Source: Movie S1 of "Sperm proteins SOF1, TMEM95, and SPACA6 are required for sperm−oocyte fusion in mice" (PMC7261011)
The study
The authors use CRISPR-Cas9 to delete testis-enriched genes, including Sof1 (Llcfc1), in mice and examine male fertility, sperm and the interaction of sperm with oocytes.

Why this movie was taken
It is part of the in vivo fertilization test of Sof1 mutant males. Hormone-treated females were mated naturally with Sof1 del/del males of the em2 line (1,024-bp deletion removing the SOF1 coding sequence); the general methods say oocytes were collected and observed 6 to 9 h after mating. The movie shows the collected oocytes live in a single transmitted-light view, with no fluorescent marker mentioned. The paper scores an egg as fertilized when it has two pronuclei. The oocytes occupy different positions in the first and last frames, so the field of view may have been moved. No control, labels, clock or scale bar is visible in these frames; frame interval and playback speed are not stated. The identification rests on the file number and the legend list.

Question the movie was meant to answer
What is the state of oocytes recovered after mating with these males, and are any sperm present, where are they and what are they doing?

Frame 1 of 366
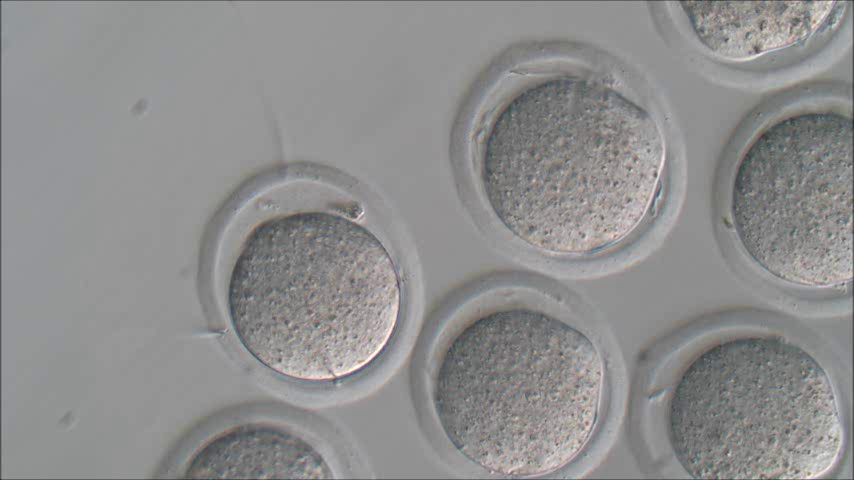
These are ovulated mouse oocytes, each enclosed by a zona pellucida, with a fluid-filled perivitelline space between this coat and the egg's plasma membrane. A mouse egg normally waits in metaphase II. A sperm that has undergone its acrosome reaction crosses the zona, binds the egg membrane through IZUMO1 on the sperm and JUNO on the egg, then fuses. Fusion starts calcium oscillations that release cortical granules, which hardens the zona against further sperm, and restarts meiosis, leading to a second polar body and two pronuclei. Mating with males lacking SOF1 tests which of these steps the mutant sperm can complete inside the female.

The eggs here are intact, single, round cells with evenly granular cytoplasm, and no pair of pronuclei is evident in this focal plane. One plane of one frame cannot exclude them, so fertilization is not settled. The cumulus cells are gone, whether dispersed naturally or removed. Slender refractile bodies lie in the perivitelline space, most clearly beside the uppermost whole egg; they are probably sperm that have crossed the zona, though polar body fragments could look similar. Two fine threads projecting from the leftmost egg's zona, one long and one short, are probably tails of sperm still outside or partway through, and a short rod lies across that egg's lower membrane edge. Beating would identify them, which a still cannot show.

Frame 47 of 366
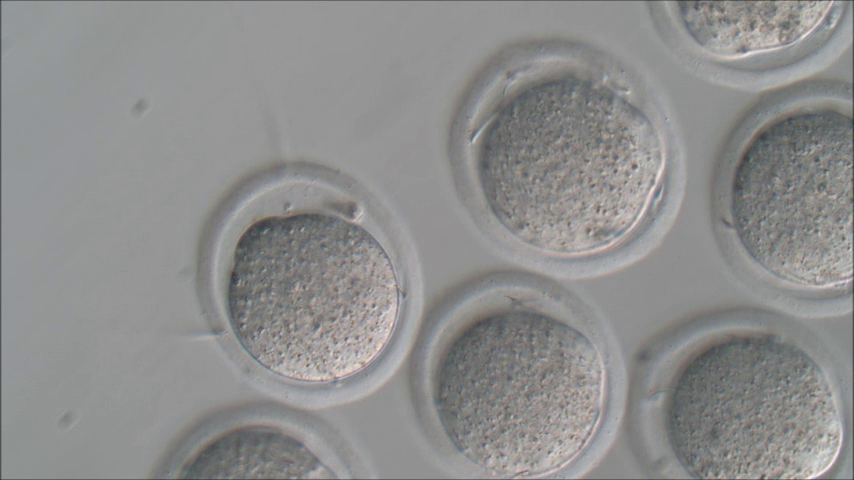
Sperm inside the zona are still moving, so at least some of the mutant sperm appear to have crossed this coat with working flagella. In the uppermost whole egg, slender bodies in the perivitelline space keep changing position and angle, and a straight rod now lies along the egg's flank where none was clear before. A similar body has come into view above the egg below it. This back-and-forth repositioning supports the earlier sperm reading over polar body fragments, although a small focus change could contribute.

A fused mouse sperm normally stops beating soon after fusion, so these moving ones have probably not fused. Whether another sperm has already fused with the same egg cannot be told here, and pronuclei are still not evident. The refractile body on the opposite flank stays put, so it could be a bound or inactive sperm, or debris. The threads outside the leftmost egg's zona also hold their places, consistent with attached, barely moving sperm.

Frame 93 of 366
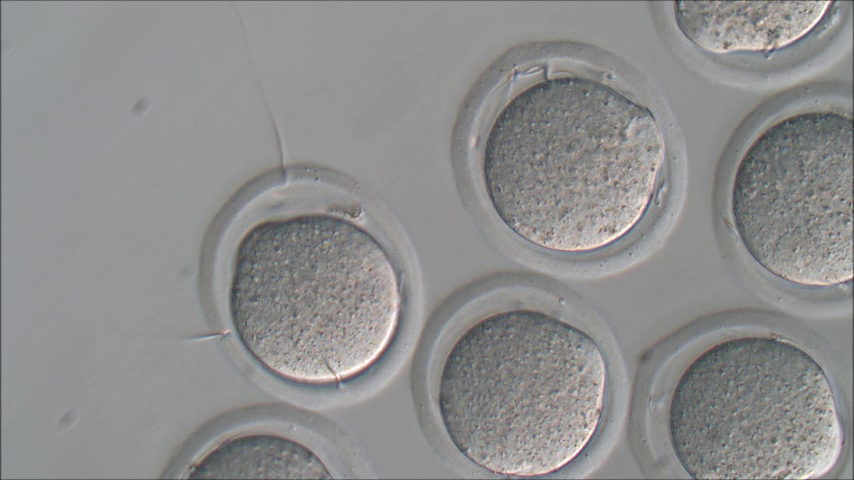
Several sperm share the perivitelline space of the uppermost whole egg, so the mutant sperm have probably crossed its zona in numbers. Bent and hooked bodies over the egg's top keep changing arrangement, consistent with flagella still bending, while the body on the far flank now resolves into loops, more like a sperm than debris. Focus shifted through the eggs here, so the vanished flank rod need not have swum away, and some motion credited earlier may be focal.

The leftmost egg holds a sperm at its zona surface: a long thread, thicker near the coat and tapering outward, fits midpiece and tail. The short rod across this egg's lower edge, in place since the start, is sharper now; it may be a sperm on the membrane, but contact cannot be distinguished from fusion.

The uppermost egg also shows a smooth, granule-poor cortical patch beside a notch. Such a patch can overlie a metaphase II spindle, but also occurs at fertilization cones. No egg clearly shows two pronuclei.

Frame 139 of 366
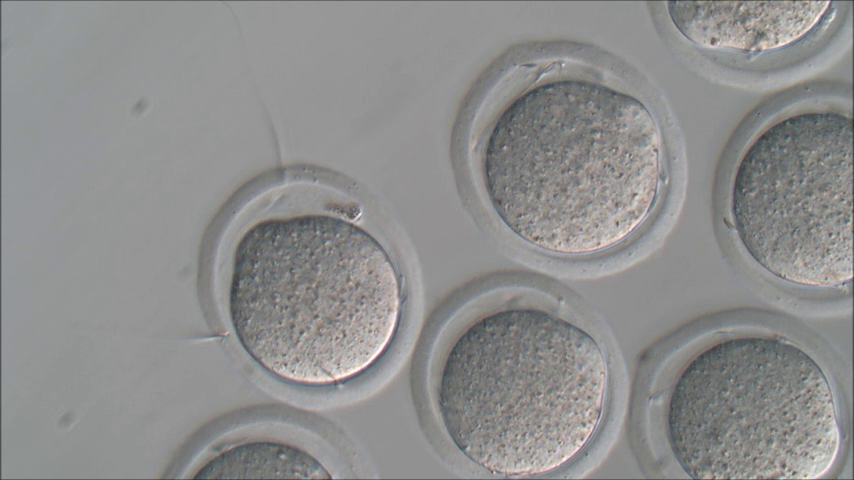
The uppermost whole egg turns inside its zona, probably driven by beating sperm. Between about frames 114 and 138 its granules and its smooth cortical patch swing together by about 11 degrees counterclockwise, in one direction, while specks in its zona stay fixed and the leftmost egg turns by less than one degree. The granules smear into concentric arcs during the fastest part, as a turning cell would give; focus drift or dish movement would not rotate one cell alone. The patch softens as it is carried round, through tilt or focus.

The likely motors lie over the egg's top, where slender bodies keep rearranging between bent, straight and crossed shapes and a straight rod reappears along the flank. The looped sperm on the far flank moves about 7 degrees in the same direction while the zona beside it does not move. It is therefore carried largely with the egg, which fits a sperm attached to or pressed on the membrane rather than held by the zona.

By contrast, the leftmost egg's rod and the threads on its zona barely move, so those sperm appear held or inactive. Two pronuclei are still not evident in any egg at the planes shown.

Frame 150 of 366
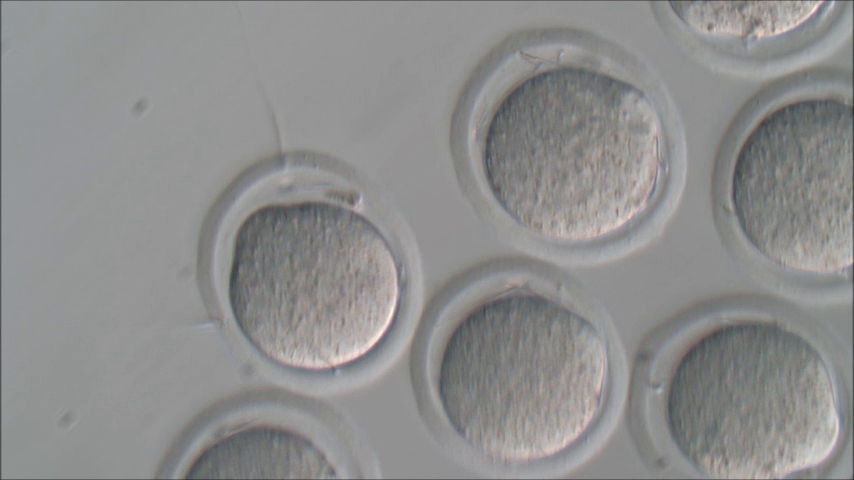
The leftmost egg probably also has a motile sperm in its perivitelline space. Above its membrane, a slender body changes from a slanted streak to a compact spot and then to a lengthening rod beside the dark granular body, while that body and the rod at the egg's lower edge keep their places. Most of this happens before all the eggs shift and blur together at the end, which is movement of the field, not of the cells. The granular body looks more like a degenerating first polar body than a sperm, though debris is possible.

Sperm above the uppermost whole egg keep rearranging, from bent to straight to crossed, so their flagella still work, but that egg's turning has stopped and its smooth cortical patch stays where the turn left it. The push on the egg is thus intermittent even while its sperm move. Motile sperm inside a second zona would strengthen the case that zona penetration succeeds; fusion remains untested here, and no pronuclear pair is evident.

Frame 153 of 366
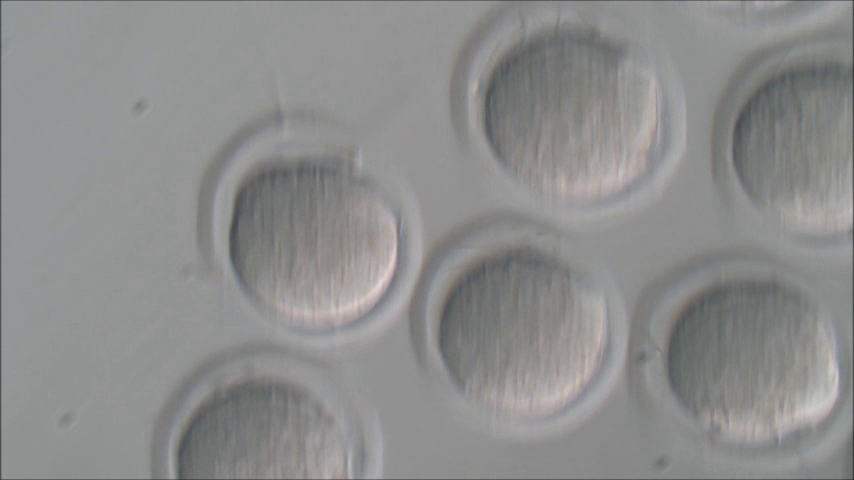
The eggs did not visibly change here. All of them, with their zonae, are carried the same way together while small specks in the optical path stay put, so the dish is being moved to bring other eggs into view. The streaked granules are motion blur and say nothing about cytoplasmic flow or egg rotation, and the apparent rearrangement of sperm over the uppermost whole egg cannot be read as beating during this shift.

The long thread on the leftmost egg's zona travels with that egg, as does the probable polar body beside its membrane. This fits a sperm held by the zona, but it is a weak test of attachment, because the surrounding medium is probably carried along too. Neither sperm fusion nor pronuclei can be judged until the eggs are sharp again.

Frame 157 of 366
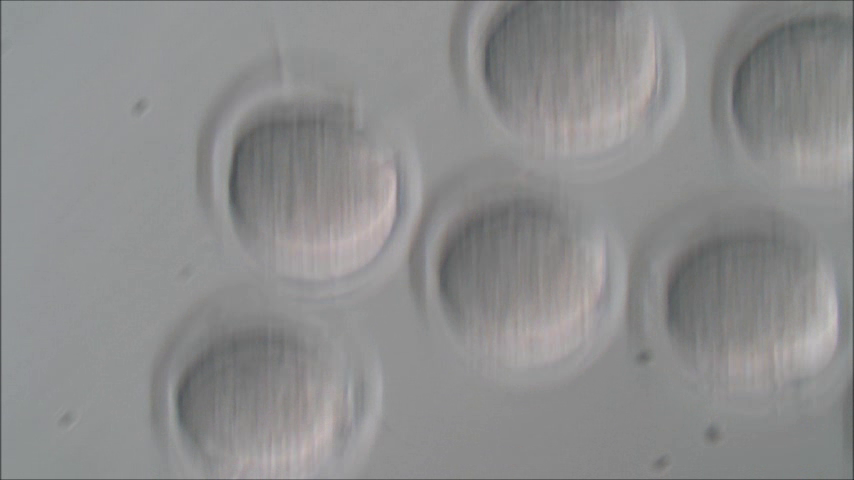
The eggs show no visible biological change here. They are still being carried together as the dish moves, keeping their spacing while specks in the optical path stay fixed, so the streaked cytoplasm and softened outlines are motion blur. The sperm over the uppermost whole egg are leaving view with that egg, and their flagellar activity cannot be followed further for now.

The long thread on the neighbouring egg's zona and the granular body beside that egg's membrane stay in place relative to the egg, even as the movement speeds up. This fits a zona-held sperm and a probable polar body, though medium carried along with the eggs keeps it a weak test.

More of the egg below that one is coming into view, a single round cell inside an intact zona. A faint streak in the perivitelline space along its flank could be a sperm, but blur prevents identification. Pronuclei and sperm fusion remain unjudgeable in every egg.

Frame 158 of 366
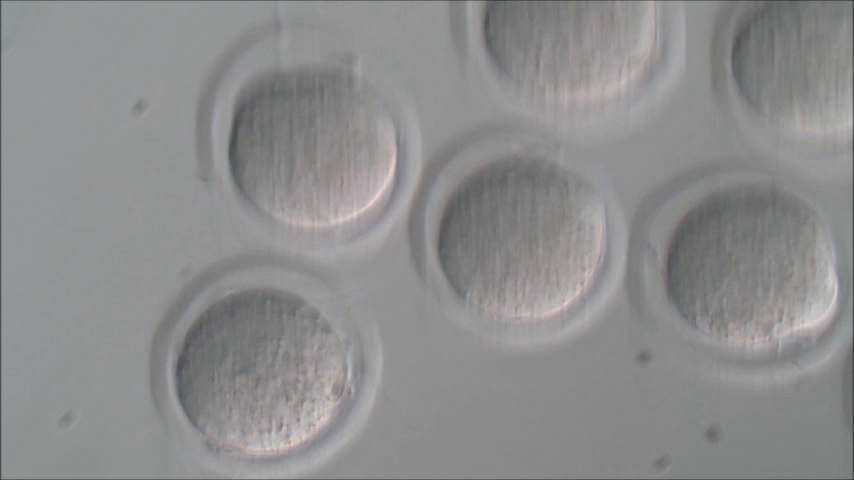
The eggs still show no biological change; they are carried together by one more step of the moving dish. The newly arrived egg is now almost wholly in view and sharp enough to show that it is a single, uncleaved cell with evenly granular cytoplasm inside an intact zona. The faint streak noted on its flank now resolves into a small refractile, uneven profile between membrane and zona. It could be a sperm pressed against the egg or a polar body remnant, and movement of the dish hides any beating. A thin line along this egg's lower edge could be another sperm on the membrane, or only the membrane's edge.

The thread on the zona of the egg above and the probable polar body beside that egg's membrane are still carried with it. No pronuclear pair is evident in the new egg, but one partly blurred plane cannot exclude fertilization.

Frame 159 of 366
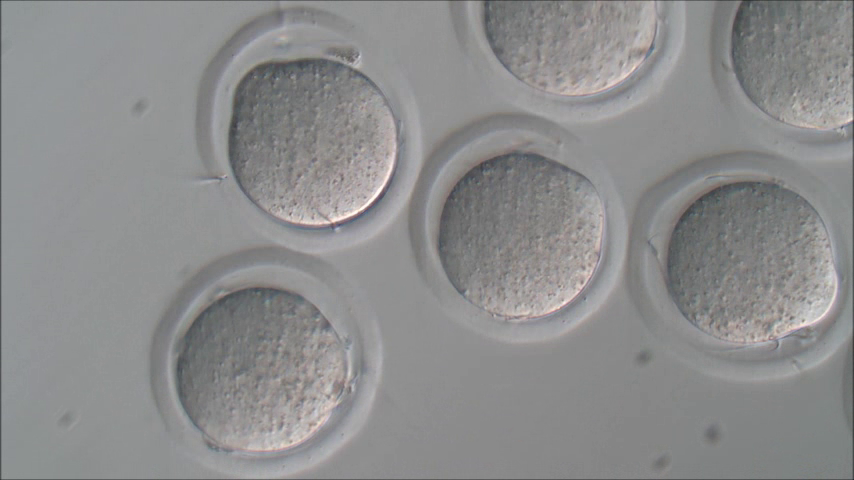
The eggs have come to rest and show no biological change, but their sharp outlines now allow a better inventory. All are still single, evenly granular cells, and none shows a pronuclear pair in this plane, so evidence of successful fertilization is still lacking, though other planes could hide nuclei.

The egg with the thread on its zona still carries the rod across its lower membrane edge, as well as the granular probable polar body. Keeping that place since before the dish moved fits a sperm bound to the membrane or lying inactive against it; neither binding nor fusion is shown directly.

The egg farthest to the right has slender profiles at several points in its perivitelline space, including thin lines above and below the cell, probably sperm that crossed the zona. The small profiles flanking the newly arrived egg could be sperm or polar body fragments. Beating cannot be judged across this step, because blur concealed their previous positions.

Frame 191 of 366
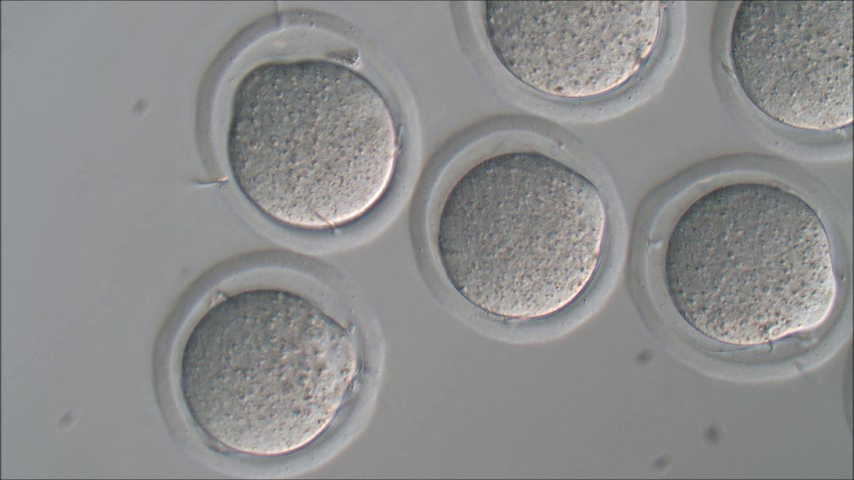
At least one motile sperm is probably inside the zona of the lower-left egg. A slender rod appears along this egg's outer flank, slides along the membrane and is gone again, while a peaked profile becomes clearer at the egg's upper shoulder. The egg itself shifts slightly within its zona while its neighbours hold position, so beating flagella may be nudging it, although a focus change accompanies this and could explain part of the change in profiles.

On the opposite flank, thin crossing bodies stay clustered, which favours sperm over the polar body fragments considered earlier. Beside them a notch and a smooth, granule-poor patch become clearer. As in the earlier egg, the patch could overlie a metaphase II spindle or be a fertilization cone, and egg tilt or focus could have revealed it.

The rod on the upper-left egg's lower edge and the thread on its zona remain in place, consistent with held or inactive sperm. No egg shows an evident pronuclear pair, and fusion remains untested.

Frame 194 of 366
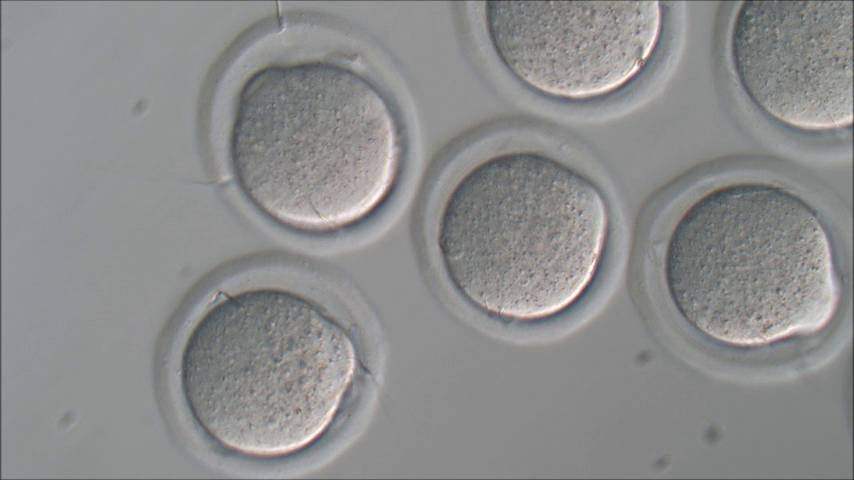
The eggs and sperm show no clear biological change here; the focus moves to another level, so profiles appear and vanish together in every egg. This gives a second optical section through the same cells, and no pronuclear pair is evident in it either.

At this level, the lower-left egg's peaked shoulder profile sharpens into a kinked thread with one arm reaching the membrane, probably a bent sperm. On its opposite flank, a fine thread runs outward from beside the notch across the zona, which could be a tail of a sperm partway through, or one lying over or under the coat. On the upper-left egg, the base of the long thread seen before the dish moved stands out again at the same point on the zona, so that sperm is still held there, and this egg's lower rod still lies at its surface.

The rightmost egg shows a smooth, granule-poor bulge more plainly. An unfertilized egg's cortex over its metaphase II spindle would look like this, but a fertilization cone remains possible without DNA staining.

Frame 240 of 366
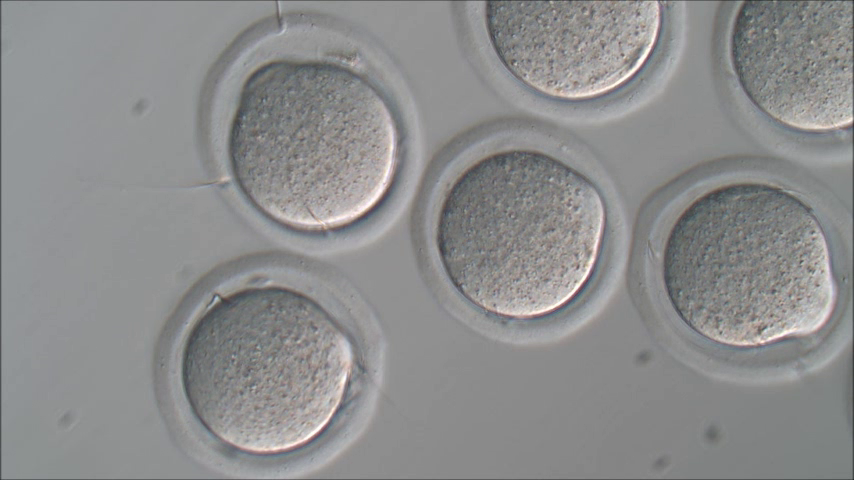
The eggs show no sign of pronuclear development as the focus passes through another level and returns, so profiles again come and go in all of them together. No egg reveals two pronuclei at the levels sampled. Their absence across several planes makes fertilization less likely without excluding it.

The other planes do reveal probable sperm on more eggs. A straight thread crosses the partly cropped upper-right egg for a while, and the central egg briefly shows fine threads at its lower edge and a small rounded profile on its flank, which could be a sperm head or a polar body remnant. On the upper-left egg, the thread at its outer zona now extends nearly an egg's diameter, fitting a mouse sperm tail, while the rod at the lower membrane edge stays put.

Sperm at the lower-left egg's shoulder alternate between short parallel rods and a kinked thread. They may still be flexing, but refocusing could produce this. Fusion remains untested.

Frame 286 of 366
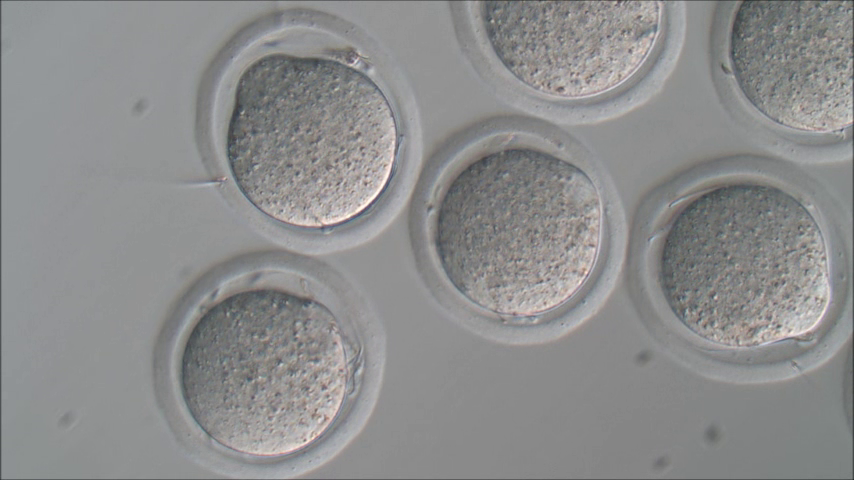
The lower-left egg is turning inside its zona, probably pushed by beating sperm. Its granules swing as one body by about 25 degrees counterclockwise over this interval, with only part of it coinciding with the early refocus, while the upper-left egg, in the same focus, does not turn measurably. The central egg turns the same way by about 8 degrees. Beside the lower-left egg's notch, thin looped threads, probably bent tails, change arrangement as the cell turns, so their flagella may still be flexing.

The eggs still look arrested before pronuclear formation. The central egg shows a smooth, granule-poor cortical patch at its flattened shoulder, like those on the lower-left and rightmost eggs. One such patch per egg, with no pronuclear pair, fits unfertilized metaphase II eggs whose spindle excludes granules from the cortex. A fertilization cone could look alike, and no chromosomes are visible.

Late on, a small refractile body appears on the central egg's flank and rods become clearer over the rightmost egg; they may have moved there, though slight focus drift could also reveal them. The upper-left egg's lower rod fades with refocusing, which does not indicate fusion or detachment.

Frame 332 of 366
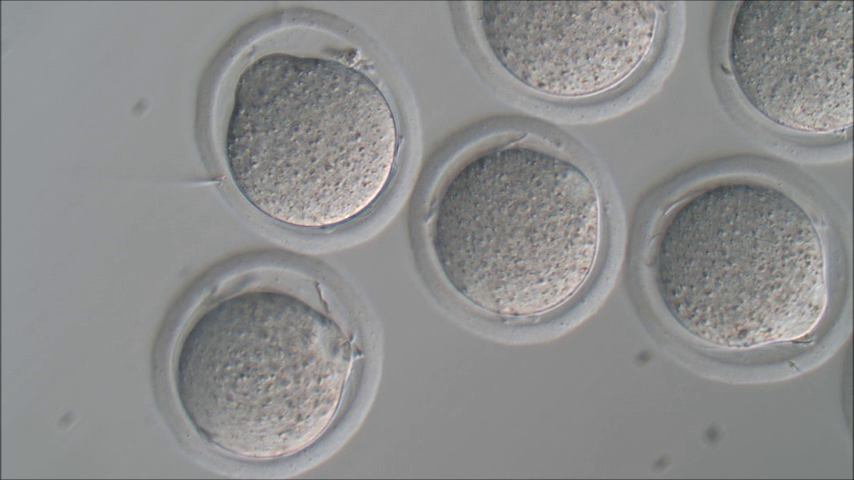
The lower-left egg reverses its turn inside its zona, probably under the push of beating sperm. After a pause and a brief refocus, its granules and smooth cortical patch swing steadily clockwise by about 20 degrees from about frame 300, smearing into arcs, while the upper-left egg stays within half a degree. The earlier turn ran the other way, so the cell goes back and forth rather than spinning fully round.

The sperm rearrange at the same time. The looped threads on the flank give way to a compact, hooked cluster that spans from the notch to the inner zona, and a faint loop at the shoulder becomes a straight rod reaching the membrane. Once formed, the cluster keeps its place against the zona while the granules and patch turn past it. It is therefore not simply carried with the egg; it may be braced against the zona and pushing on the cell. This fits sperm that are motile but unfused, though neither the force nor binding is directly shown.

Rods also become clear above the central egg and along its flank, probably sperm within its zona. No egg shows a pronuclear pair, and the upper-left egg's zona-held thread stays put.

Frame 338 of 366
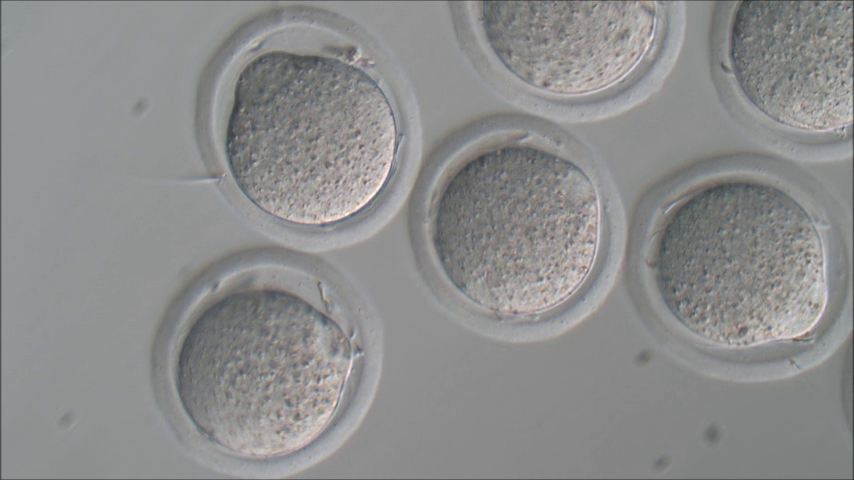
The lower-left egg keeps turning slowly inside its zona, by about 3 degrees clockwise, continuing the direction it had. The upper-left egg does not turn measurably over the same interval and the central and rightmost eggs turn by about one degree or less. The dish also begins to shift a little, carrying cells and zonae together while specks in the optical path stay put; this softens the granules in every egg but does not rotate them.

The lower-left egg keeps its rod at the shoulder and the hooked cluster at its notch in the same arrangement, so no flagellar beating can be seen directly even though the cell still moves.

The thread on the upper-left egg's zona stays anchored at the same point, while its faint outer end can be traced a little farther; that fits a held sperm's tail, and slight focus drift is as likely as bending. No pronuclear pair appears.

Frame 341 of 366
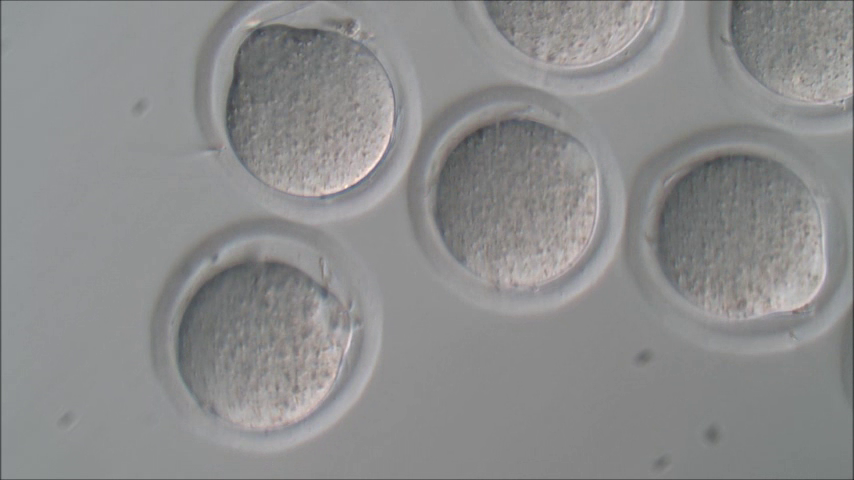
The eggs and sperm show no clear biological change; the dish is being moved again, carrying every egg and zona the same way while specks in the optical path stay put. During this shift the granules streak in parallel along the direction of travel in all the eggs, so the streaks do not report cytoplasmic flow. Transport of the dish does not produce arcs or turn one cell alone, so it cannot account for the lower-left egg's earlier turning.

The lower-left egg's shoulder rod, notch cluster and smooth cortical patch travel with it in much the same arrangement, so no flagellar beating can be separated from the movement. A thin line now shows above the upper-left egg's membrane, near the probable polar body. It could be a sperm tail inside the zona, but residual blur and a slight focus change prevent calling it an arrival. This egg's zona-held thread fades with blur, while its base stays at the coat. Pronuclei cannot be judged here.

